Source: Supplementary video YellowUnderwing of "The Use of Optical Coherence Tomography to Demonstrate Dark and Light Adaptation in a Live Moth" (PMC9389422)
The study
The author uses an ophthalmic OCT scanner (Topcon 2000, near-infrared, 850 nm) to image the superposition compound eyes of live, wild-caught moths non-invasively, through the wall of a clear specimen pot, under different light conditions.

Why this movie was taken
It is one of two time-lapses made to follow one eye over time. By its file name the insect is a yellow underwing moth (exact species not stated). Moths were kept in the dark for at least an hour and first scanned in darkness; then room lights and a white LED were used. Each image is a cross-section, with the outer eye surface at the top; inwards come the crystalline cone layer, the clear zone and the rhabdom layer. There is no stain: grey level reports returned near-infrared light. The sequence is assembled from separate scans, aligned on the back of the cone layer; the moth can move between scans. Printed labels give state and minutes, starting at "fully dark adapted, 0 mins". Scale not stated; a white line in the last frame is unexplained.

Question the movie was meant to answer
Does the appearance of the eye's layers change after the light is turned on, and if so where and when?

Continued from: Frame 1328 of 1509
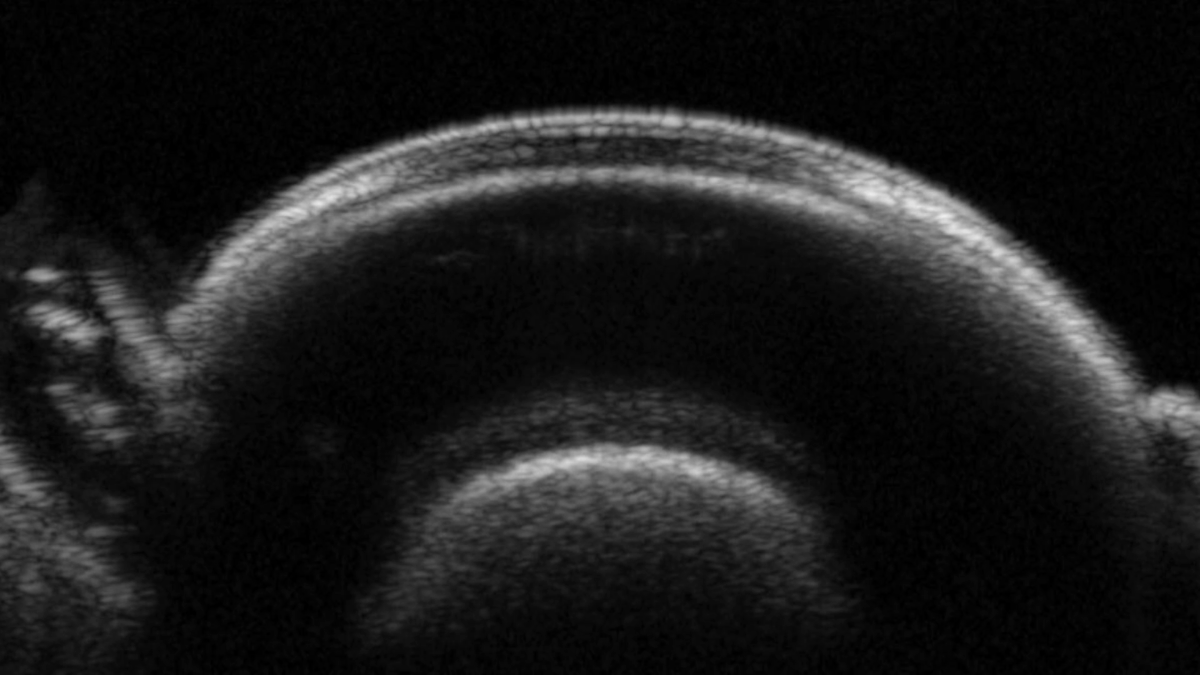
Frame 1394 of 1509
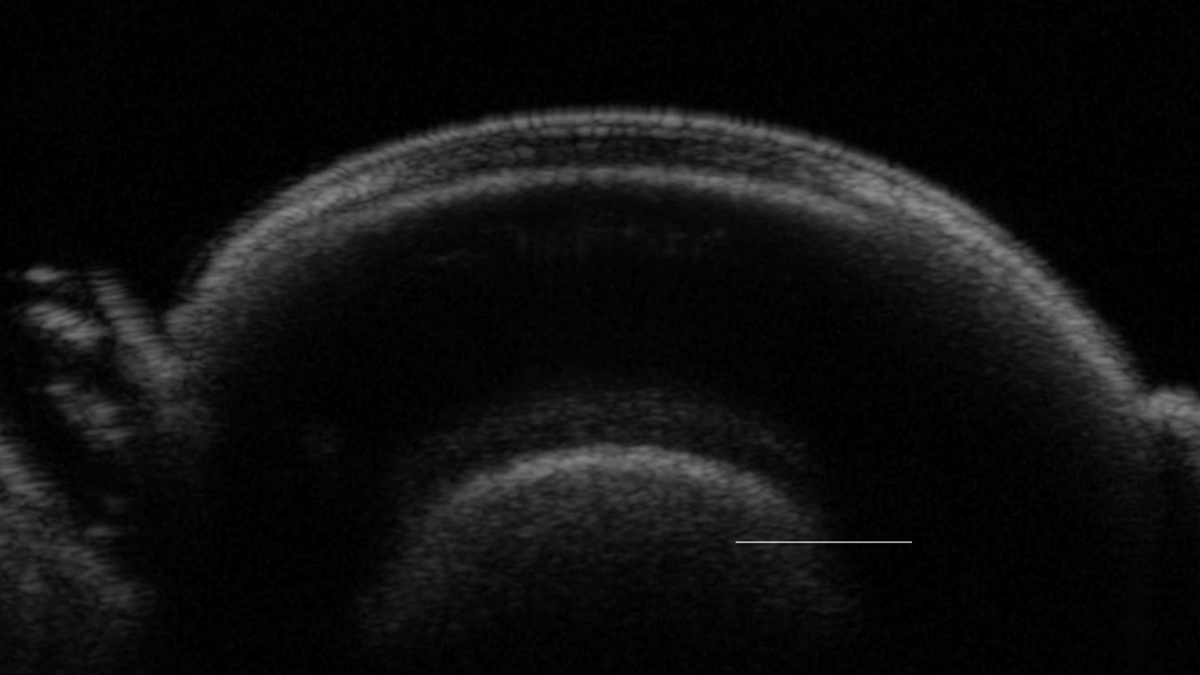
The eye shows no further response: its reopened state belongs to a scan now labelled 70 minutes, presumably 70 minutes into dark adaptation. Seen alone, that scan keeps the thin inner cone edge, dark clear zone, broad retinal arc and presumed rhabdom band, so these weren't residue of the 50-minute scan. The late dimming is the movie fading out, because cornea, cones, retina and head scales all darken together; pigment returning would brighten the region behind the cones while hiding the retina.

Across the movie, scatter rose behind the cones and the retinal return vanished by the 39-minute light-adapted scan, then both reversed by 50 minutes and stayed reversed at 70. Screening pigment moving inward and back explains this best, restoring the open path that pools dim light onto the rhabdoms. The early timing remains uncertain because section and tilt varied, and flank haze persists, so complete withdrawal there isn't shown.

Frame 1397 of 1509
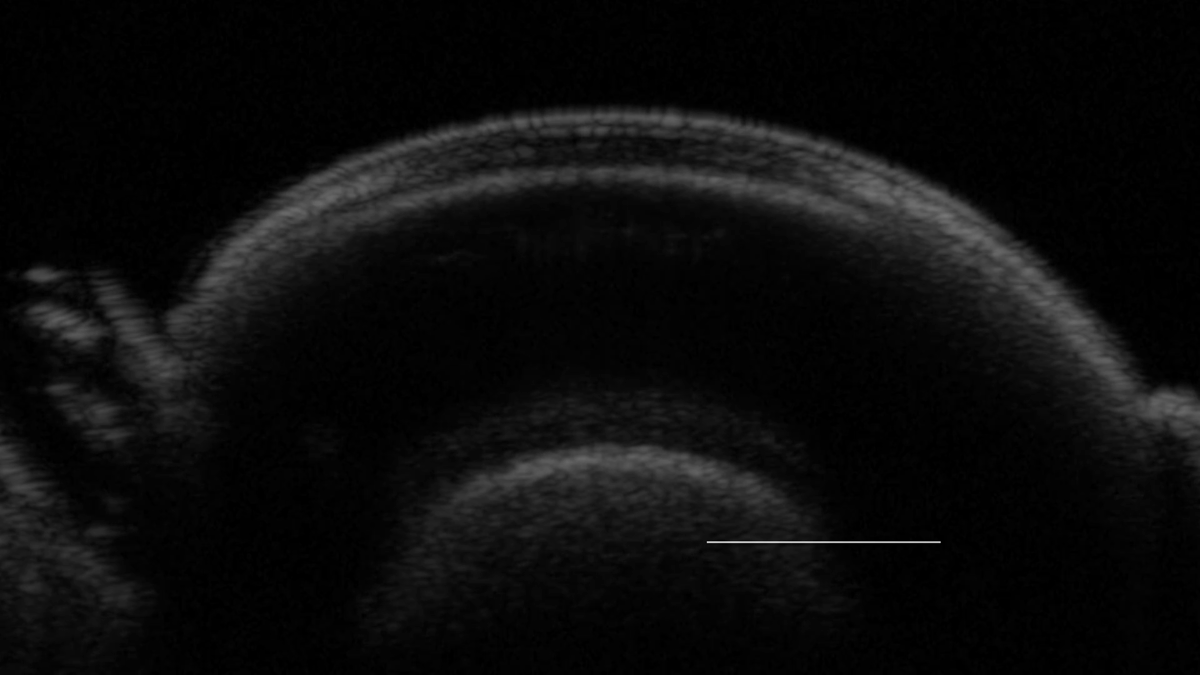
The eye did not change over this interval. The 70-minute scan is still fading out, and cornea, cones, flank haze, retinal arc and head scales all dim together, with every layer at the same depth and with the same fine texture. Pigment moving inward would instead shift the balance, brightening the region behind the cones while hiding the retina. The white line lengthens evenly in both directions over a static eye, so it is an added graphic and neither a structure nor a usable scale bar.

The last state shown is therefore the reopened one. The central cone edge is thin, the clear zone is dark with its row of specks, and the retina is visible beneath it, all consistent with screening pigment probably held among the cones so that many facets can share their light. The remaining flank haze fades in step with the rest, so these frames cannot show whether it is lingering pigment or oblique scatter from the cones.

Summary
A moth's superposition eye pools light from many facets onto each rhabdom across a clear zone. Screening pigment can restrict this by moving inward from between the cones. The title card names a large yellow underwing. In the dark-adapted scan, the cones have a sharp inner edge, the clear zone is dark, and the rhabdom layer stands over a bright arc. Scans to 6 minutes, presumably counted from lights on, show no convincing response. By 8–13 minutes the inner cone edge is ragged, and by 13 the retinal arc has narrowed. From 16 minutes scatter behind the cones rises clearly, reaching about 15% of the way to the arc at 16, a quarter at 20, a third at 22 and two-fifths at 39 ("fully light adapted"), when the arc is absent.

Dark adaptation reverses this. The arc is absent at 0 minutes, short and central at 24, and broad at 50 and 70, when the central cone edge is thin again. The scatter is only partly withdrawn at 24 minutes and gone from behind the central cones by 50. Pigment moving inward and back is the best explanation, but it is inferred from scattering. Some flank haze remains.

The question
Yes for appearance and place, but only coarsely for time. Scatter rises just behind the cones and into the outer clear zone, while the rhabdom layer and its arc fade. Compare frame 245 (dark) with 650 (13 minutes, ragged cone edge, narrower arc), 705 (16 minutes, thicker band), 969 (22 minutes) and 1124 (light adapted, arc absent). Frames 1211 and 1328 show reversal in the dark.

The scatter is the steadier measure. It first clearly exceeds every dark scan at 16 minutes, and agrees between two scans labelled 20 minutes whose retinal return differs about fourfold because section or tilt changed. Onset probably lies between 8 and 16 minutes. No scan falls between 22 and 39 minutes, or between 24 and 50 in the dark. The paper's other movie, of a gold spot moth, shows the same order: thicker scatter and a narrower arc at 18–21 minutes, and a broad arc again by 41 minutes of dark. Neither movie includes a constant-dark control, so light isn't proved to cause each step.

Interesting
1. The inner cone edge is tufted at 13 minutes but smoother at 16. Neighbouring pigment cells may release pigment at different times. Confidence is low, since a different section could roughen the edge. Fixing eyes at these times for electron microscopy, alongside repeated volume scans, would test it.

2. The arc narrows from its flanks while its centre stays bright: to about 80% of its early width at 13 minutes and half at 19. The centre returns first in the dark (24 minutes). Pigment may block oblique paths first, narrowing the superposition aperture. Confidence is moderate, because tilt could mimic this, but the gold spot's arc also narrows. Volume scans of a fixed head at several beam angles, compared with eyeglow size, would test it.

3. The rhabdom band fades sooner than the arc beneath it. By 17–19 minutes the central band returns about half its 13-minute light, while the arc's centre keeps about 90%; the band is restored by 50 minutes of dark. In another noctuid, rhabdoms within the clear zone nearly disappear in light (PMC10889546), so the rhabdoms themselves may change as well as being screened. Confidence is low, because a weak band is easily lost under added scatter. The arc's depth is no sign of movement, since it varied as much among early scans. Matching OCT to histology or micro-CT of both states would test it.

